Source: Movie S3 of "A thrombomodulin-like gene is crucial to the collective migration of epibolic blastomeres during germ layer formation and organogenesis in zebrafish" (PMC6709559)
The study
The authors ask what TM-b, a zebrafish protein resembling human thrombomodulin (TM), does in early development. They lower its level by injecting a morpholino (MO) at the 1 to 2-cell stage, and in some embryos also supply human TM, then examine several tissues and behaviours.

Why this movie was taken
It belongs to the tests of neural development. Spontaneous movement is used as a reflection of locomotor networks. Embryos at about 24 h post-fertilization were video-recorded under a dissecting light microscope for 5 min, and movement episodes were counted for each embryo. There is no fluorescent marker. The frames show 17 embryos in three columns (5, 6 and 6 from left to right), without labels, clock or scale bar. The experiment compared wild-type, TM-b MO, and TM-b MO plus human TM embryos; whether each column is one of these groups, and which, is not stated. It is also unsure whether the file covers the full 5 min or plays at real speed.

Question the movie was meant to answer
How often does each embryo move spontaneously, and does this differ between groups of embryos?

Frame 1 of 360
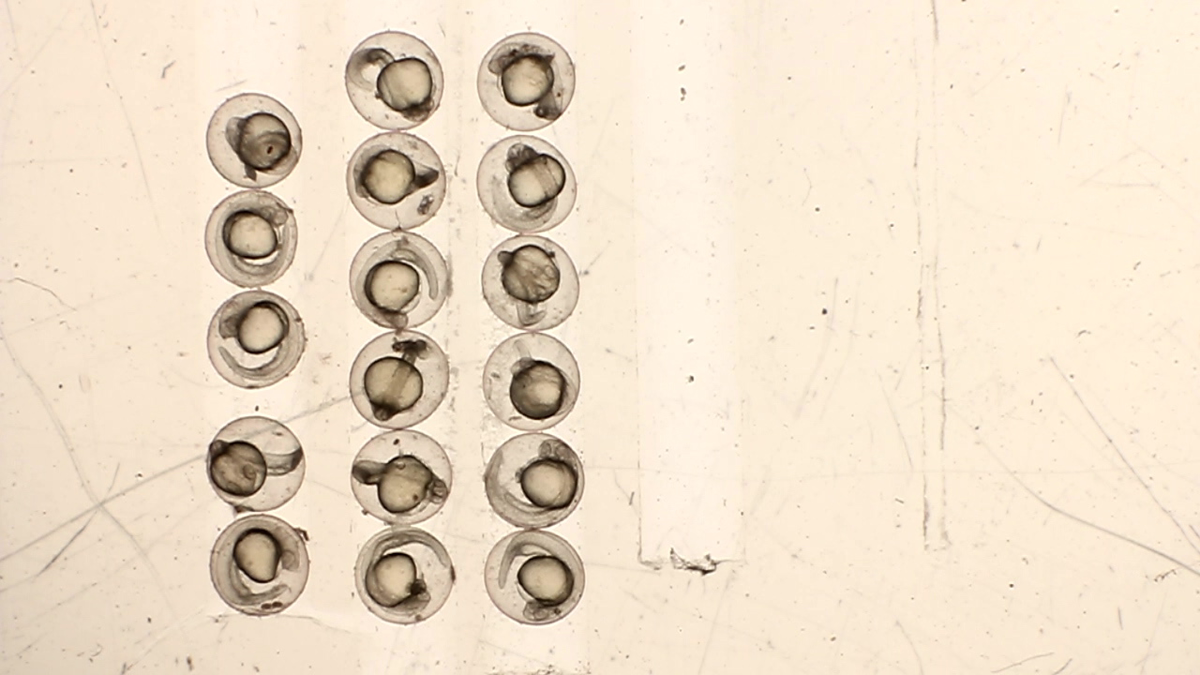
Each embryo is a small motor system still sealed in its chorion: a young spinal cord wired to segmental trunk muscle, fed by the large yolk ball. From work on other zebrafish, spontaneous coiling begins at about 17 h, peaks a couple of hours later and has become less frequent by 24 h. Rhythmically active spinal interneurons, electrically coupled through gap junctions, depolarize the primary motor neurons on one side. Those neurons excite the muscle, the tail bends over, and the two sides tend to alternate. The brain is not needed, so coiling frequency reports largely on the spinal circuit, its motor axons and the muscle. Lowering TM-b could change the rate by altering any of these, or simply by delaying development; restoration by human TM would argue that the effect is specific.

All 17 embryos have a head, a rounded yolk and, where the orientation shows it, a long tail freed from the yolk and curved inside the chorion, as expected near 24 h. They lie in varied orientations, some on their sides and others with the back or belly toward the viewer. A curved tail is also the resting posture in this confined space, so this single frame cannot show who is coiling, and group identity remains unknown.

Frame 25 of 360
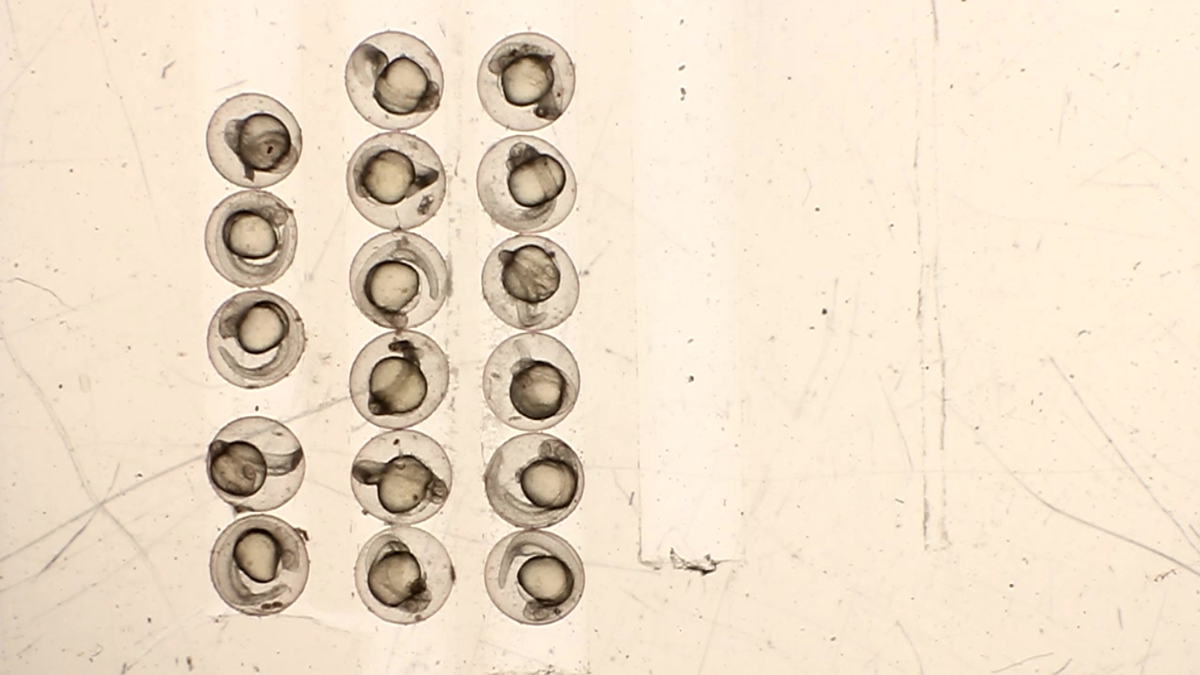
Spinal circuits in three middle-column embryos fire during this interval. The lowest is already moving as the recording opens: its long tail swings off the chorion wall fast enough to blur, and within about ten frames it is folded behind the yolk. One side's motor neurons probably drove that trunk muscle together. The tail then stays folded and does not spring back, so either the muscle is still active or the chorion and yolk are slowing its return; posture alone cannot separate these.

The fourth embryo down coils next, from about frame 10, turning its body and yolk and bending its tail. The top one begins only at about frame 21. Their staggered starts fit each cord pacing itself, rather than a shared jolt.

The second embryo in the right column and the top one on the left creep slightly, without any sudden bend. Such slow, even shifts look more like a body unfolding after an earlier coil, perhaps before recording began, than like new firing. The other four left embryos keep their poses, but this is too short a sample to call them inactive.

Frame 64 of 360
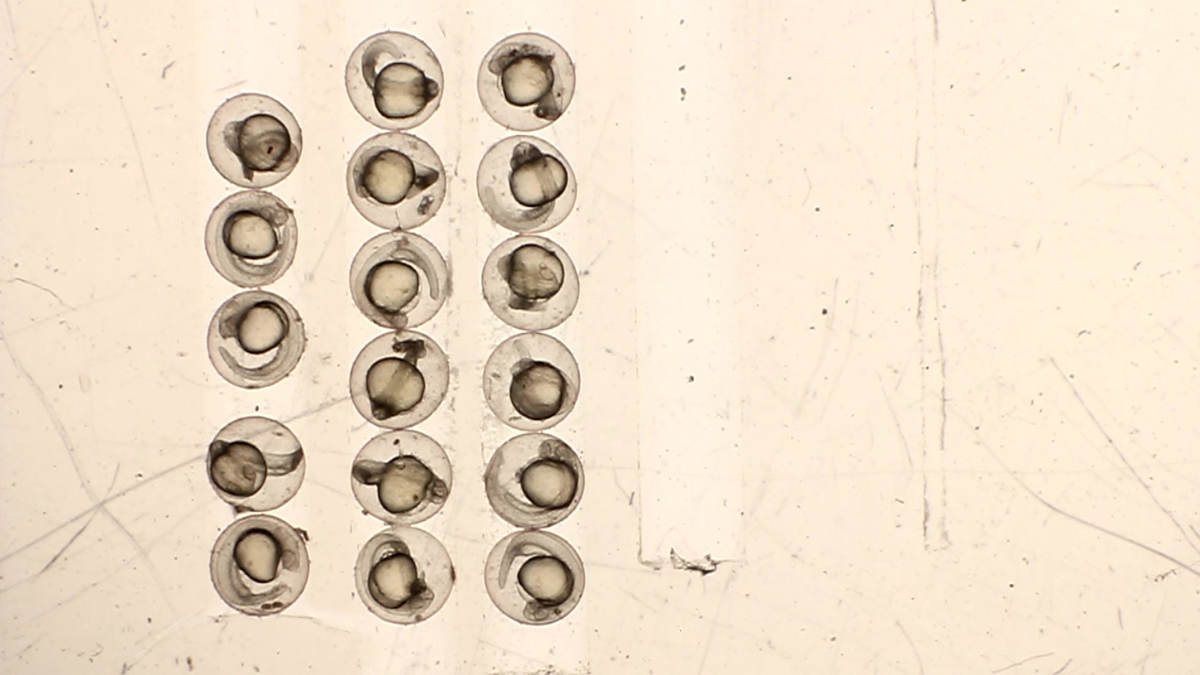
The top embryo of the middle column carries through the coil it has just begun. Its trunk and yolk turn within a few frames, then its tail sweeps across above the yolk and finally opens into a curve along the chorion, all by about frame 53. The movement is continuous and mostly weakens as it goes, so one strong contraction followed by unfolding could explain every pose, although small late surges leave room for extra bursts.

In the right column, the third embryo is still until about frame 49, then rolls abruptly: its body and yolk turn, its tail extends to one side, and the tail is drawn in under the yolk. Quiet followed by an abrupt turn fits intermittent firing, with trunk muscle pushing the body against the chorion. A second surge about ten frames after the first may be another burst.

The two earlier middle movers now differ. The fourth drifts most of the way back toward its starting pose, as relaxing muscle and a springy notochord would allow, while the lowest keeps its tail folded and opens only a little. In the left column the top embryo still creeps and the others hold. With group identity unknown, the contrast between columns cannot be assigned to TM-b loss.

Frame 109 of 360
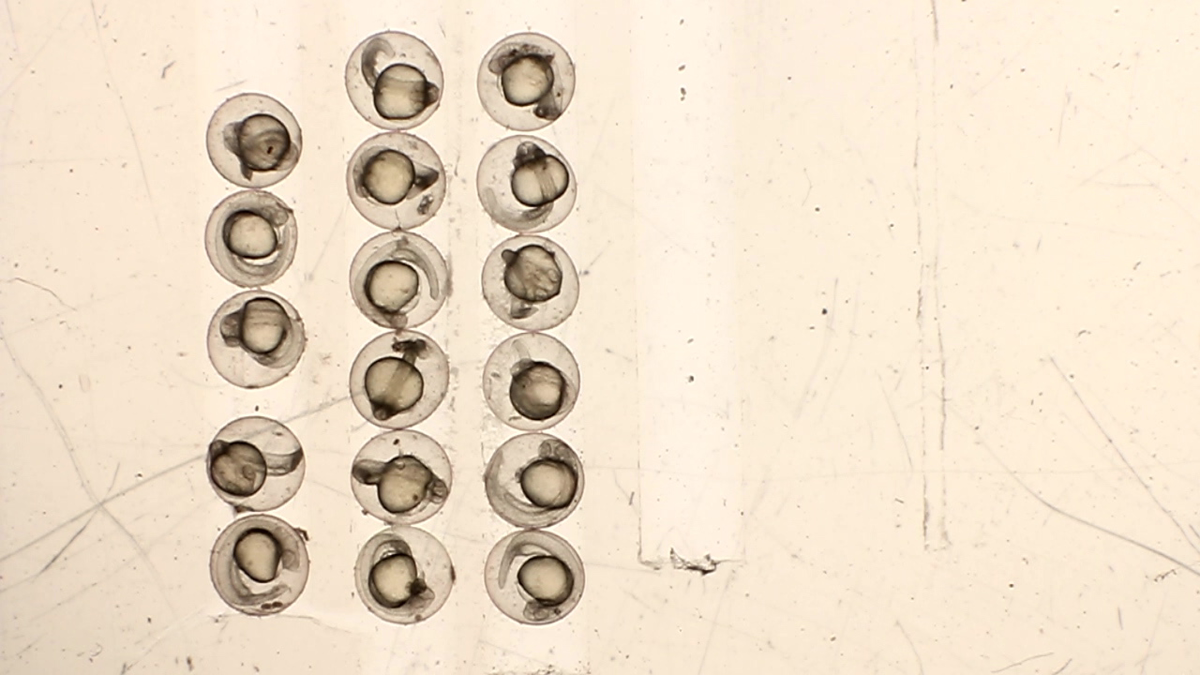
The left column now shows its first clear spinal output, so at least one embryo there has a working path from cord to muscle. Its third embryo lies still for most of the interval, then turns its body and yolk. Its tail still follows the chorion at first, but by the end it has left that wall and lies tucked beside the yolk, with the trunk across the yolk. Trunk muscle probably contracted on one side and, pushing against the chorion, rolled the whole animal. The long quiet beforehand fits infrequent firing of the pacemaking circuit, and shows why stillness in the earlier samples could not mean paralysis.

In the right column, the third embryo keeps turning early on, then makes smaller tail adjustments, perhaps further weak bursts or passive settling after the roll. The top middle embryo, so active before, shifts only slightly. Most others hold their poses, including the other four on the left. The difference between columns may therefore be one of rate, but this sample cannot establish that.

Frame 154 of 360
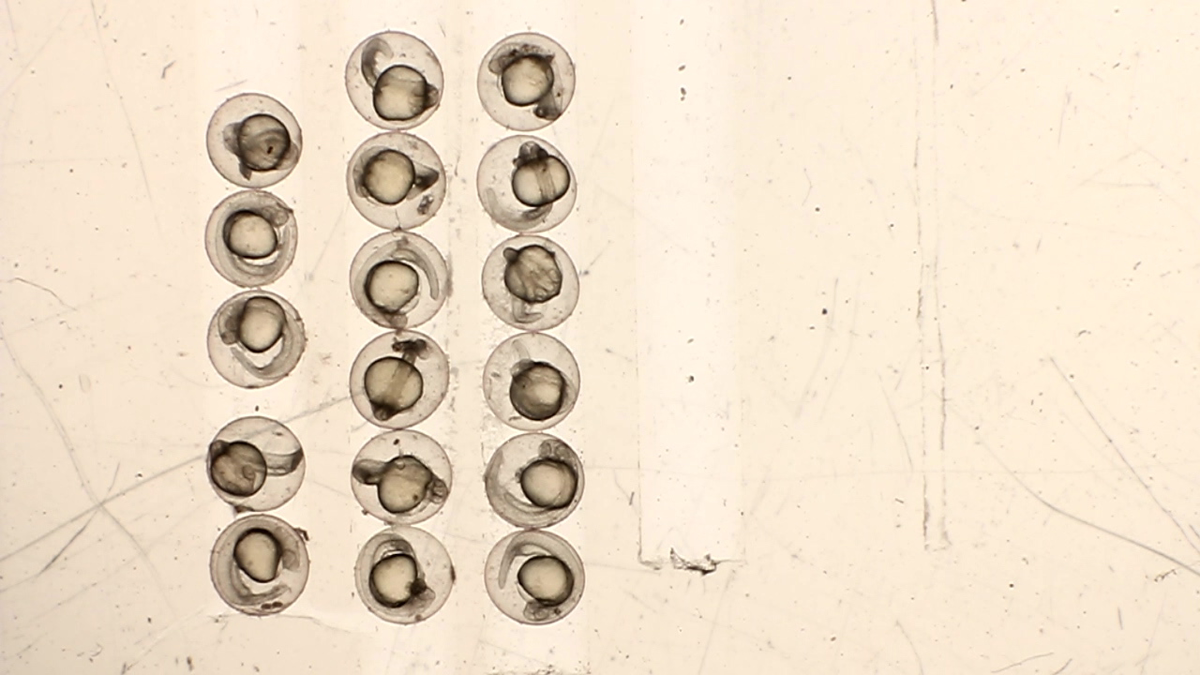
The third embryo on the left is finishing the movement it began in the last interval. Its tail swings out from beside the yolk in steps, until it lies in an open curve along the chorion, while the trunk rolls off the face of the yolk. Nearly all of this happens in the first half, and the pose then holds. The unfolding probably combines muscle relaxation and the springiness of the notochord and trunk after motor drive ends. A second burst on the opposite side could also push the body back, and these samples cannot separate the two. The embryo's return to quiet fits one brief episode between long silences.

In the right column, the third embryo again adjusts its tail beneath the yolk without another full roll. The middle column is now quiet, including its earlier active top embryo, so activity there comes in bouts. The other left embryos still show no clear movement, and a column ranking from any short window would mislead.

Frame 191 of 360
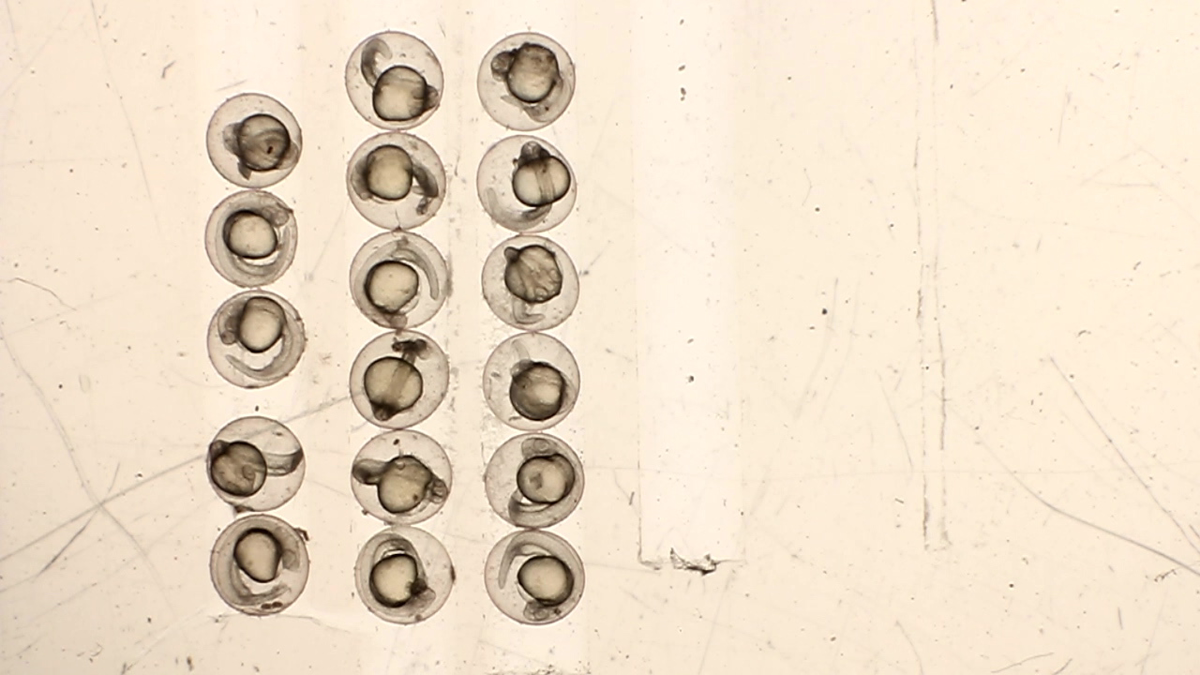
Spinal circuits in three embryos that had shown no clear movement before now fire, so activity is spreading to new animals rather than staying with the early movers. In the right column, the fifth embryo is still at first, then rolls: its tail leaves the chorion wall, the trunk turns around the yolk, and the tail ends folded beneath it, a pose it then holds. The top embryo there turns over an overlapping period, its tail swinging from beside the yolk to below it. The three embryos between them stay still, which argues against a shared jolt and for each cord pacing itself.

In the middle column, the second embryo turns only at the very end, bringing its trunk and tail alongside the yolk. Each roll probably reflects one-sided trunk contraction pushing against the chorion, although the stepwise turns could include several bursts.

The right column's third embryo is now quiet, and the left column shows no new coil. Recruitment of late movers means that differences in rate need the whole recording.

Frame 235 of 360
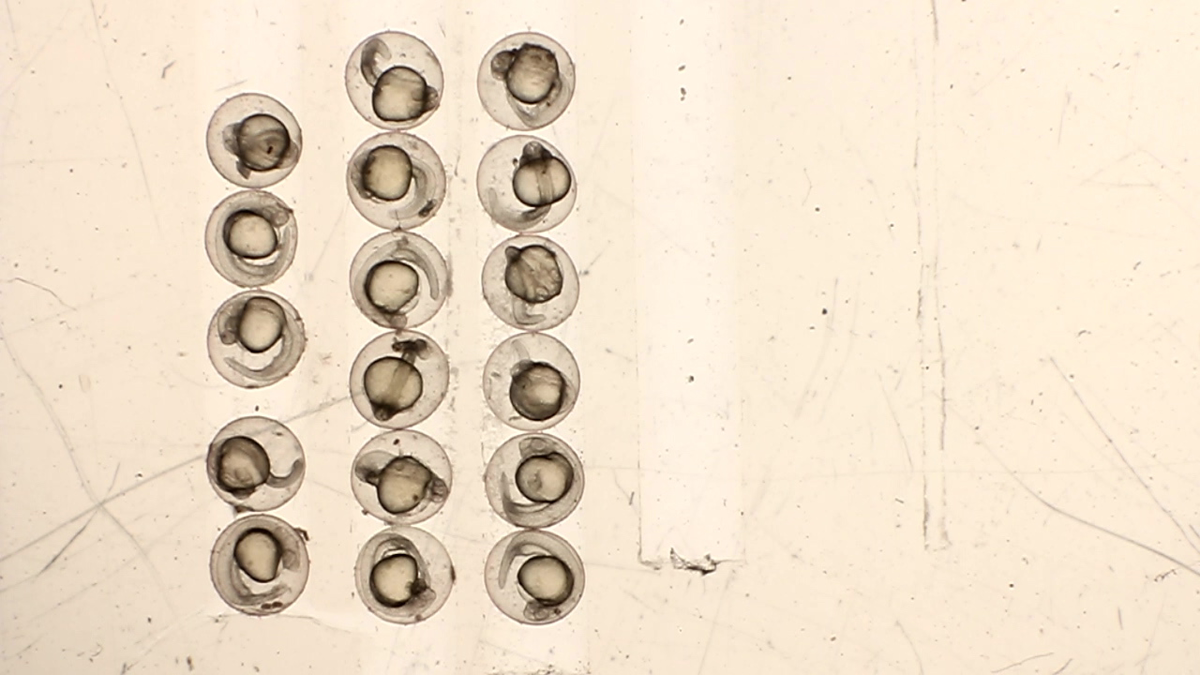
The fourth embryo in the left column now shows its first clear coil, so a second animal there has a working path from spinal cord to muscle. Its trunk and tail lie still until about frame 229, when the yolk turns and the tail, previously stretched across to the chorion, bends into a hook. This is probably the start or middle of a one-sided contraction, since no return has yet been seen.

In the middle column, the second embryo completes the roll it had just begun: its tail swings into an open arc along the chorion within a few frames, and the pose then holds. The fifth embryo there fires for the first time. Its tail twitches at about frame 199, then a stronger bend lifts it beside the yolk near frame 207, after which it slides partly back toward its old pose. Two pulses so close together could be two bursts, although which side contracted cannot be seen.

The top right embryo, after about ten quiet frames, jerks its tail again near frame 203 and then uncurls it slowly below the yolk. The abrupt start suggests a second, weaker burst, although a tail slipping free of the chorion would look similar.

Most others stay quiet. The left column's movers so far appear only after long silences, which suggests infrequent firing rather than paralysis, but its group remains unknown.

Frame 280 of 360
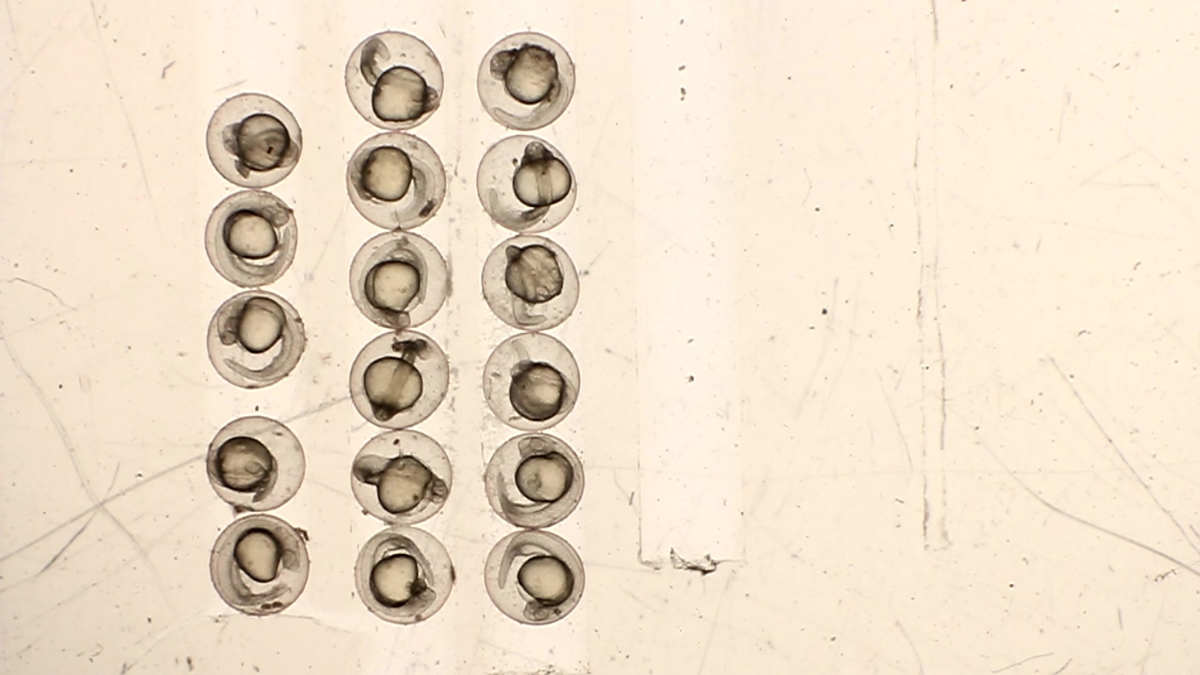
The fourth embryo on the left carries its coil through, confirming the strong motor burst suggested by the earlier hook. Its tail sweeps down and is drawn in under the yolk by about frame 245 as the body rolls. After only about ten still frames, the tail tip slides out again beside the yolk, close to where it vanished, and lengthens slowly to the end of the interval. Fast folding followed by slow, fading emergence fits a brief contraction and then elastic unfolding against the yolk and chorion, although weak firing could help. The rolled yolk and trunk do not return to their earlier pose.

The third embryo in the middle column now shows its first clear episode. Its tail straightens slightly, then sweeps in from the chorion wall to lie behind and beside the yolk as the trunk rotates. Two quick surges, near frames 241 and 245, may be separate bursts; the tail then begins to ease outward. One-sided trunk contraction fits this best.

The top right embryo finishes uncurling its tail early in the interval. All six middle embryos have now coiled, against two of five on the left. Most others stay quiet here, and with the groups unidentified this contrast cannot be tied to TM-b.

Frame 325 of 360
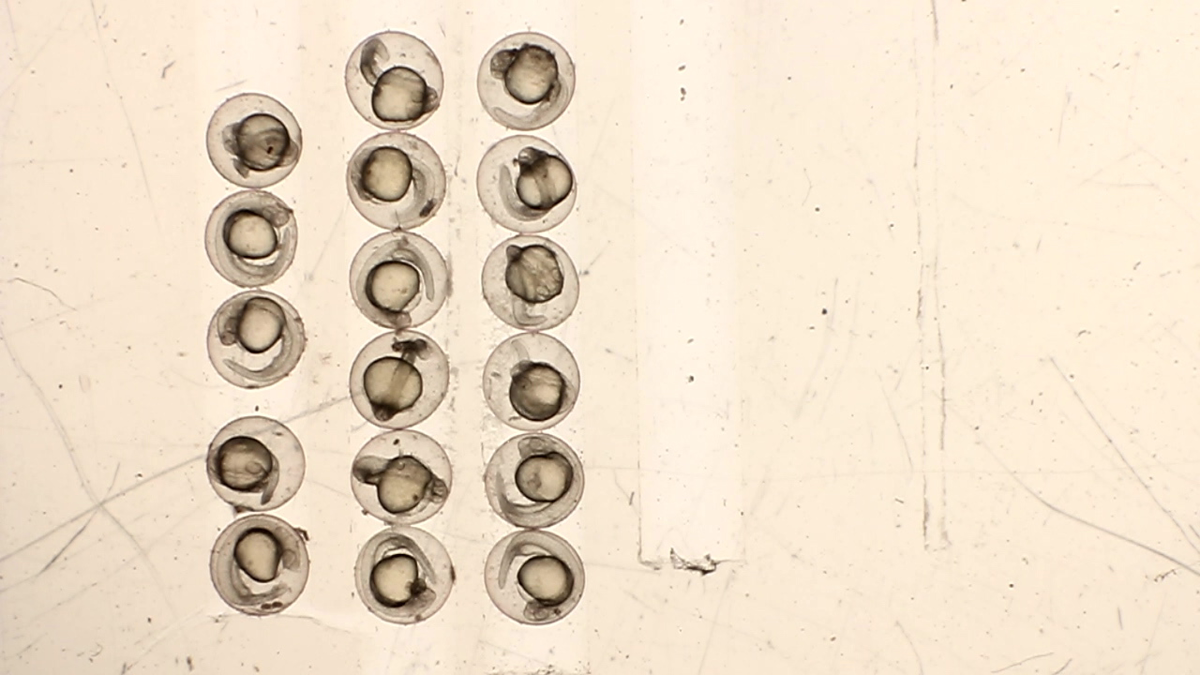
The second embryo in the right column gives its first clear coil, after long quiet with only slight shifts. Through most of the interval its tail lies in an arc along the chorion. Then, between the last two samples, the tail is drawn up beside the yolk while the head, trunk and yolk tilt together. Such an abrupt change after silence fits a burst from one side's motor neurons shortening the trunk muscle on that side. No return is seen yet, so it may still be contracting.

Two recent movers are slowly coming out of their coils. In the fourth embryo on the left, more of the tail emerges from beside the yolk, and the tail of the third in the middle column opens away from the yolk. These small, gradual changes are probably elastic recoil of the notochord and trunk as muscle relaxes, though weak firing could contribute.

Almost all the others hold still, including the other four on the left. Most cords are therefore between bursts, and this quiet interval does little to separate the columns.

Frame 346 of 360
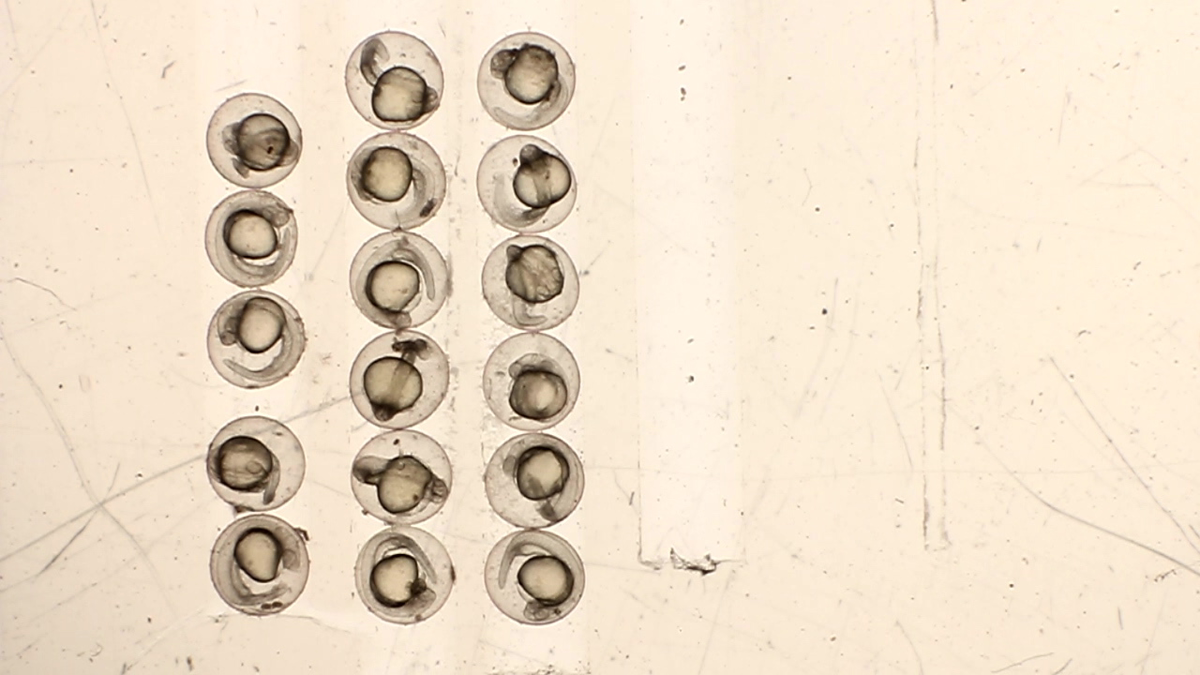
Two neighbouring spinal circuits in the right column fire at different times. The fifth embryo starts at about frame 326: its tail leaves the chorion wall, swings out beside the yolk, then disappears behind the body as the trunk rolls across the yolk, and reappears tucked beneath it. Movement almost stops near frame 341, then a second fast turn begins. Two strong surges so close together suggest two motor bursts. In other zebrafish, double coils, one to each side, appear at about 24 h (PMC8492062), but which side fires here cannot be seen. This embryo also rolled earlier, so its cord has fired in at least two separate episodes.

The fourth embryo there stays still until about frame 334, near mid-interval, then draws its extended tail in against the yolk while its body turns, its first clear coil. Its touching neighbour had then been rolling for about eight frames and might have nudged it. But the neighbour's earlier roll moved it not at all, so its own pacemaker is the simpler cause.

The second embryo's tail swings back out below the yolk, probably relaxation after its recent coil or another burst. The left and middle columns stay essentially quiet. With five of six right embryos having now moved, counts from short windows remain unreliable.

